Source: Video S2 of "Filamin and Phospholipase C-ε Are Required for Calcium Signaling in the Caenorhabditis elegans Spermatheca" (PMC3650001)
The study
The authors film the spermatheca, the contractile myoepithelial tube that stores sperm and where oocytes are fertilized before passing to the uterus, in living, anaesthetised worms, and test which genes act in its calcium signaling and constriction.

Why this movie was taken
It is a control for the calcium-sensor movies. A wildtype animal expresses ordinary, calcium-insensitive GFP from the fln-1 promoter in the spermatheca, during a first ovulation. (The caption names the GCaMP strain xbIs1101, but its title and the main text indicate GFP, xbEx0811; probably a caption error.) Wide-field epifluorescence, one focal plane, one panel; colour is a lookup table of intensity, cool colours low. The oocyte comes from the right; the spermatheca-uterine valve is toward the left. The sujc core cell lies below the embryo. Field 100 × 50 µm. Clock is min:s, starting 30 s before oocyte entry and running to 11:58; playback 20 times real time.

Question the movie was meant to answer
Do changes in tissue shape, or photobleaching, alter the measured fluorescence when the marker does not respond to calcium?

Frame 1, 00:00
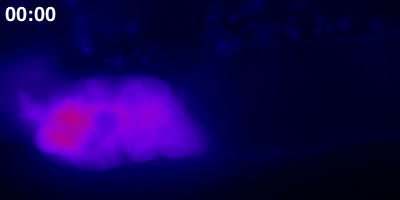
The spermatheca is waiting, empty of any oocyte and folded in on itself, about 30 s before its first ovulation. In *C. elegans* it is known to be a single-layered tube of 24 myoepithelial cells, 8 in the distal neck and 16 in the bag, closed off from the uterus by a valve whose core is the sujc syncytium. Normally, gonadal sheath contractions pull the dilating neck over the mature oocyte, sperm in the bag fertilize it, and the stretched cells respond with IP3-dependent calcium release that drives actomyosin contraction. The valve then opens and the embryo passes to the uterus.

Here the cells carry plain GFP, which shows how much labelled cytoplasm lies in the light path but cannot report calcium. The bag is a compact, lobed mass some 40 µm long, as expected of folded cells never yet stretched. Its signal is strongest near the valve, probably because cytoplasm is thicker or overlaps there, or because expression is higher; a dimmer central patch may be the sperm-filled lumen. The unlabelled proximal gonad beside it, where the oocyte should be, is dark. The test is how far stretching, refolding and bleaching alone change this signal.

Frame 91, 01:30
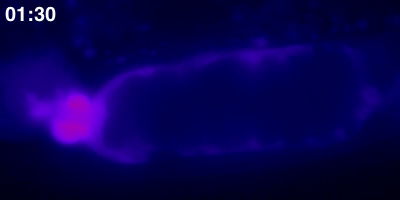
The spermatheca has taken in its first oocyte, and its folded wall has been stretched into a thin sleeve around it. Until about 00:30 the bag stays compact while faint distal-neck cells extend toward the gonad. The oocyte then pushes into the bag, prying its walls apart by 00:44, and most of the unfolding is over by 01:00. The neck is drawn over the trailing end more slowly. Only by 01:30 do its two sides just meet behind the oocyte, as a faint, pointed seam closing a chamber roughly 70 µm long. This probably combines sheath pulling with neck constriction; fertilization itself cannot be seen.

GFP over the middle of the bag falls by about two thirds, most of it between 00:40 and 01:00, leaving mainly the wall seen edge-on. Bleaching cannot explain so local a loss, because the valve end dims by less than a fifth and signal summed over the whole field by about 7%; spreading of the same cytoplasm over a larger surface can. The bright end that remains compact is probably the closed valve with adjoining proximal bag cells that have not yet been unfolded. Stretch alone therefore lowers local signal.

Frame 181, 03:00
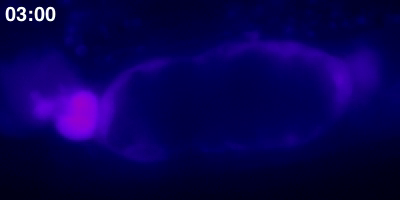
The distal neck is tightening behind the embryo while the valve stays shut, so the newly enclosed cell is held and compacted rather than moved on. From 01:30 to 02:00 the faint, pointed seam at the distal end rounds into a brighter curved wall; it then thickens more slowly, and neck cells gather into a mass just beyond it. The chamber shortens from about 70 to 61 µm and its distal end rounds, probably through actomyosin contraction in the neck and distal bag, perhaps helped by the embryo's own recoil.

GFP rises at this distal end although it cannot sense calcium, most simply because contracting cells pack more cytoplasm into the light path. In a GCaMP movie, part of such a rise would be geometric. Next to the bag, the two-lobed valve region rounds into one compact body by 02:30, perhaps reshaped by tension. Its brightest part dims by about a tenth, but signal summed over the whole field is the same at 03:00 as at 01:30, so bleaching over these 90 s is small and the valve dimming is more likely a change of shape.

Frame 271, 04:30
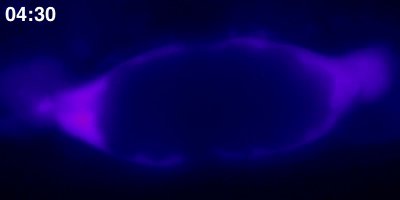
The spermatheca is tightening at both ends around the embryo, probably building the tension that precedes exit, but the valve does not yet let it through. By 03:30 the distal wall begins to taper into the neck. The two then form a thick, continuous plug, probably as neck cells contract. The embryo keeps its length (about 56 µm inside the walls).

The rounded body at the valve joins the bag wall between 03:30 and 03:44, then flares into a funnel against the embryo by 04:30. Background granules vanish at that same step, so a focus shift probably exaggerates the join; the later flaring is gradual and more likely real, from pulling by the wall or pressure from the embryo. Because this body opens out into the wall, it probably does include proximal bag cells.

GFP rises in the neck while the valve end dims slightly. Opposite local trends argue against bleaching alone and fit cytoplasm gathering distally and spreading proximally, with focus contributing.

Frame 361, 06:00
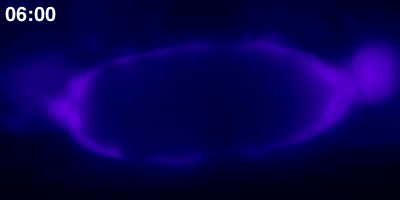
The bag wall is probably being pulled distally over the embryo while the embryo presses into the proximal bag, so the spermatheca is loading its exit end without yet opening it. From 04:30 to 06:00 the embryo-facing side of the valve funnel moves about 4–5 µm toward the uterus, while the distal end of the chamber hardly moves, so the space inside lengthens to about 61 µm. Bright patches on both side walls drift some 4 µm the other way, toward the neck. The funnel thins steadily into a curved wall, which supports its containing proximal bag cells. Work on this tissue describes the valve as pulled open by contraction of the proximal bag cells (PMC6473838), which this opposite drift would fit. No embryo passes beyond it.

The neck's continuous plug pinches into a round knot, set off from a thickening distal wall by a notch from about 05:30. Local constriction at the neck-bag junction probably does this, though tilt could contribute, since the knot also blurs.

GFP falls where proximal cells spread and rises distally where tissue thickens, again without calcium sensing. Uniform bleaching cannot produce both.

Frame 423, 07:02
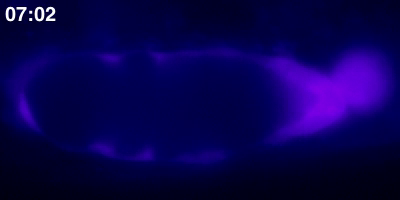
The spermatheca has opened its valve for the first time and is starting to expel the embryo. Across the embryo's front, the wall thins first on the side facing the background granules, where it is only a faint thread by about 06:30. On the other side, a bright curved piece then comes away from the bag wall between 06:36 and 06:40. This piece is probably the sujc core: in other animals it plugs the valve until the first embryo pushes it out (PMC6473838, PMC8569451). Here it leads the embryo's front, about 10 µm toward the uterus by 07:02. The bag's edges slide back along the embryo, leaving its rounded front about 20 µm past them. The front creeps until 06:36, then advances two to three times as fast, as expected when exit resistance falls. The dim tissue beyond, perhaps uterine, flattens around the front.

The bag draws up from both ends: side-wall patches move distally, while the distal wall closes into a wedge that advances toward the uterus. Actomyosin contraction probably drives this. The notch between wedge and neck knot fills in by about 06:50 as the thickening wedge crowds against the knot, which stays a round mass.

Distal GFP rises clearly as contracting tissue thickens. Calcium cannot cause this, and bleaching would lower it.

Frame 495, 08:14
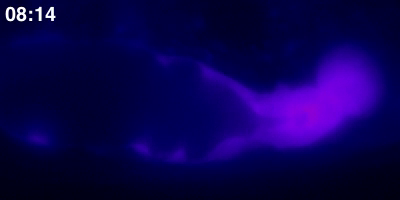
The distal bag is closing behind the embryo and squeezing it steadily toward the uterus. The wall patches retract 6–13 µm distally while the embryo's trailing end moves about 10 µm the other way, so the length still sleeved by bag wall roughly halves, to some 25 µm. The front leaves the field by about 07:38. Actomyosin shortening of the bag cells probably drives this, with the tapered rear helping convert circumferential squeeze into forward push.

The probable sujc core stops travelling outward with the front by about 07:26 and slips back along the embryo's lower flank. The embryo thus passes beside the displaced plug rather than carrying it away, so the core probably stays tethered to the valve or uterine wall.

Behind the embryo, the walls meet around a dim slit, probably the collapsing lumen, which ends in a small dim spot by 08:14. GFP there rises, mostly by 07:50, as refolding cells stack in the light path; contraction alone thus brightens a calcium-insensitive marker, outweighing any bleaching.

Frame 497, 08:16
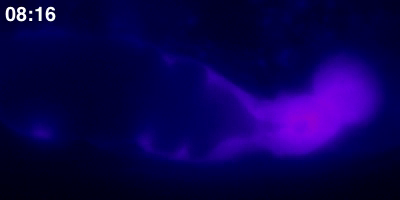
The spermatheca is being carried by a brief shift of the surrounding body rather than entering a new phase of expulsion. Within 2 s the distal bag and neck swing nearly 2 µm sideways, the sujc region moves about 1.5 µm the opposite way, and the proximal wall patches, lying between them, move sideways by less than 1 µm. Nearby background granules shift about 2 µm as well, so the tissue is pivoting or bending as a unit, probably from a body-wall or gut movement despite anaesthesia, perhaps with some tilt. A similar pivot at about 02:58, which swung back within 2 s, came when the valve was shut, so it need not have anything to do with exit.

The wall patches and the sujc region also shift roughly 1 µm distally. Bag shortening may contribute, but this is faster than their earlier retraction and the sujc shares it, so most is probably passive. The embryo's trailing end makes no clear further advance, and the walls keep their tapered shape.

The GFP pattern travels with the tissue without clear brightening. A measuring region fixed in place could still register a jump, from movement rather than calcium or bleaching.

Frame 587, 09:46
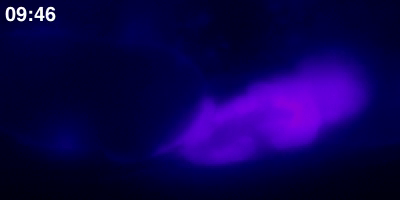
The spermatheca has nearly finished expelling the embryo, and its emptied bag is refolding behind it. The trailing end advances fastest before 08:46, by roughly 10 µm, and changes from a point to a rounded pole, probably as the embryo recoils once freed from the tapering squeeze. After that the embryo hardly moves, while the bag's open rim slips off it. One lip travels about 10 µm distally and also around the pole, whereas the sujc-side lip shifts only about 3 µm. The deep sleeve thus becomes a shallow, oblique cup. Continued bag shortening and elastic recoil probably drive this. The displaced sujc patch drifts about 6 µm back toward the bag along the embryo's flank, perhaps as stretched tissue recoils. In other animals the sphincter that stays behind after sujc is pushed out is the syncytium around it, so this drift does not show the valve closing. The patch's late dimming and blur coincide with blurring of background granules and probably reflect defocus.

GFP rises in the proximal bag as its walls pile up around a dim band, probably the re-forming lumen. Refolding thus restores signal that stretch had lowered, without calcium sensing, so the earlier loss was not mainly bleaching.

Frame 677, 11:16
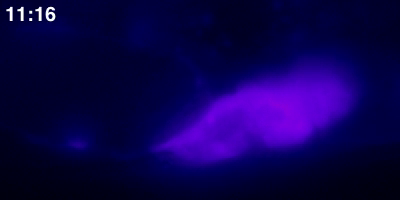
The spermatheca has settled into an emptied, closed-looking pouch, with the embryo probably free of it. The last lip around the embryo's pole flattens by 10:00 and merges into a smooth wall by 10:16. The embryo-facing side of the bag thus changes from concave to straight, then slightly bulging by 11:00, as expected once the embryo no longer indents it. Recoil and residual contraction probably close the mouth. The bag then changes little, easing 3–4 µm toward the uterus as though its distal pull is relaxing. A body movement at 10:12 swings it about 1.5 µm sideways and back within seconds, without changing its shape.

The bag still tapers along the embryo's flank toward the displaced sujc patch, which drifts another 3 µm back but remains about 18 µm away. The patch regains sharpness from about 10:38; background granules do not clearly sharpen with it, so it has probably moved back into focus by itself.

Bag GFP stays high, with only slight dimming at its brightest fold. Unfolding, focus or minor bleaching could explain that; a steady shape thus gives a nearly steady signal.

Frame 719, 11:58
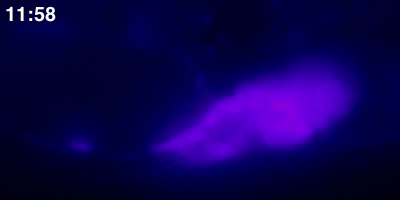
The spermatheca is at rest after its first ovulation: over these last 42 s the refolded bag keeps its outline, and the dim band that is probably its lumen stays in place. No new oocyte enters and no contraction is visible, so any remaining muscle tone is steady. The displaced sujc patch drifts only about 1 µm further toward the bag and stays well short of it. The sphincter around the old plug site cannot be picked out, so the movie ends without showing whether the valve has closed.

Bag GFP is nearly constant, with at most a slight local brightening, which small refolding or focus changes could produce. The slight dimming before 11:16 was therefore probably not progressive bleaching.

Across the movie, GFP falls with stretch and rises with contraction and refolding, mostly gradually and in step with shape. Signal summed over the whole field barely follows these local swings: it settles about 9% below its start by 01:40 and then holds with no trend. Shape therefore redistributes local signal, while bleaching is minor. Similar slow trends in a GCaMP movie need caution, but rapid pulses or waves without matching deformation would more likely report calcium.

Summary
The spermatheca is a stretchable myoepithelial tube that takes in an oocyte, holds it during fertilization (not visible here) and squeezes the embryo into the uterus. It begins folded and empty. Between about 00:30 and 01:00 the oocyte pries the bag open. The neck's sides meet behind it by about 01:30 and tighten to 03:00. Until about 06:30 the valve holds. Meanwhile the neck and distal bag thicken, and the proximal bag thins as it spreads over the embryo's front. The proximal wall thins away on one side of the front, and by 06:40 a bright piece, probably the sujc core that plugs an unused valve, comes away from the bag on the other and is pushed out. The front then advances two to three times as fast. The distal bag closes into a wedge behind the embryo while its side walls draw distally, probably through actomyosin contraction. By 10:16 the bag is off the embryo, and it stays refolded and quiet to 11:58, although valve closure is not seen. GFP falls where cells spread and rises where they gather and refold.

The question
The movie answers clearly for shape and nearly as well for bleaching. Stretch lowers local GFP: the mid-bag loses about two thirds of its signal by 01:30. Contraction and refolding raise it, in the distal wedge at 07:02 and the emptied bag at 09:46. Yet signal summed over the whole field, as far as the display allows, falls only about 9% by 01:40 and then stays level for ten minutes. Shape therefore mainly moves signal about, and bleaching can have taken no more than roughly that early tenth unless something offsets it; focus and light lost from the field could share in it. The final bag does not regain the initial peak, but that peak lay at the still-plugged valve end. The calcium-sensor companion, Video S1, shows the contrast: its summed signal rises at least fivefold and can nearly double within 8 s, whereas here it never changes by more than about 8% in that time. I saw no rapid pulses or waves; brief body movements at about 02:58, 08:16 and 10:12 only shift the pattern.

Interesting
1. The emptied bag ends roughly 30 µm or more distal to its starting place, and the embryo's trailing part lies where the bag was. The spermatheca may release embryos partly by withdrawing over them. I am fairly sure of the displacement, less of its cause, since the body may have shifted. Tracking bag, embryo and body-wall landmarks together would test this.

2. The neck and distal bag tighten for minutes before the proximal wall parts, and the wall thins first. Tension or pressure may help open the valve; other work describes proximal bag cells pulling it open while distal contraction pushes (PMC6473838). The order is clear; causation is a guess. Laser-cutting the proximal or the distal wall separately, before exit, should show which contributes more.

3. The front opens beside the probable sujc core rather than through its middle, so the embryo passes with the core on one flank. Displacement of the core at first ovulation is known (PMC6473838, PMC8569451), and Video S1 shows a similar one-sided opening. The core then drifts back about 15 µm but does not rejoin the bag. I am fairly sure of the path, less of the identity, and unsure whether the opening is truly one-sided or only looks so in one focal plane. Markers for sujc and for the surrounding sujn syncytium, imaged in z-stacks through first and second ovulations, would tell.

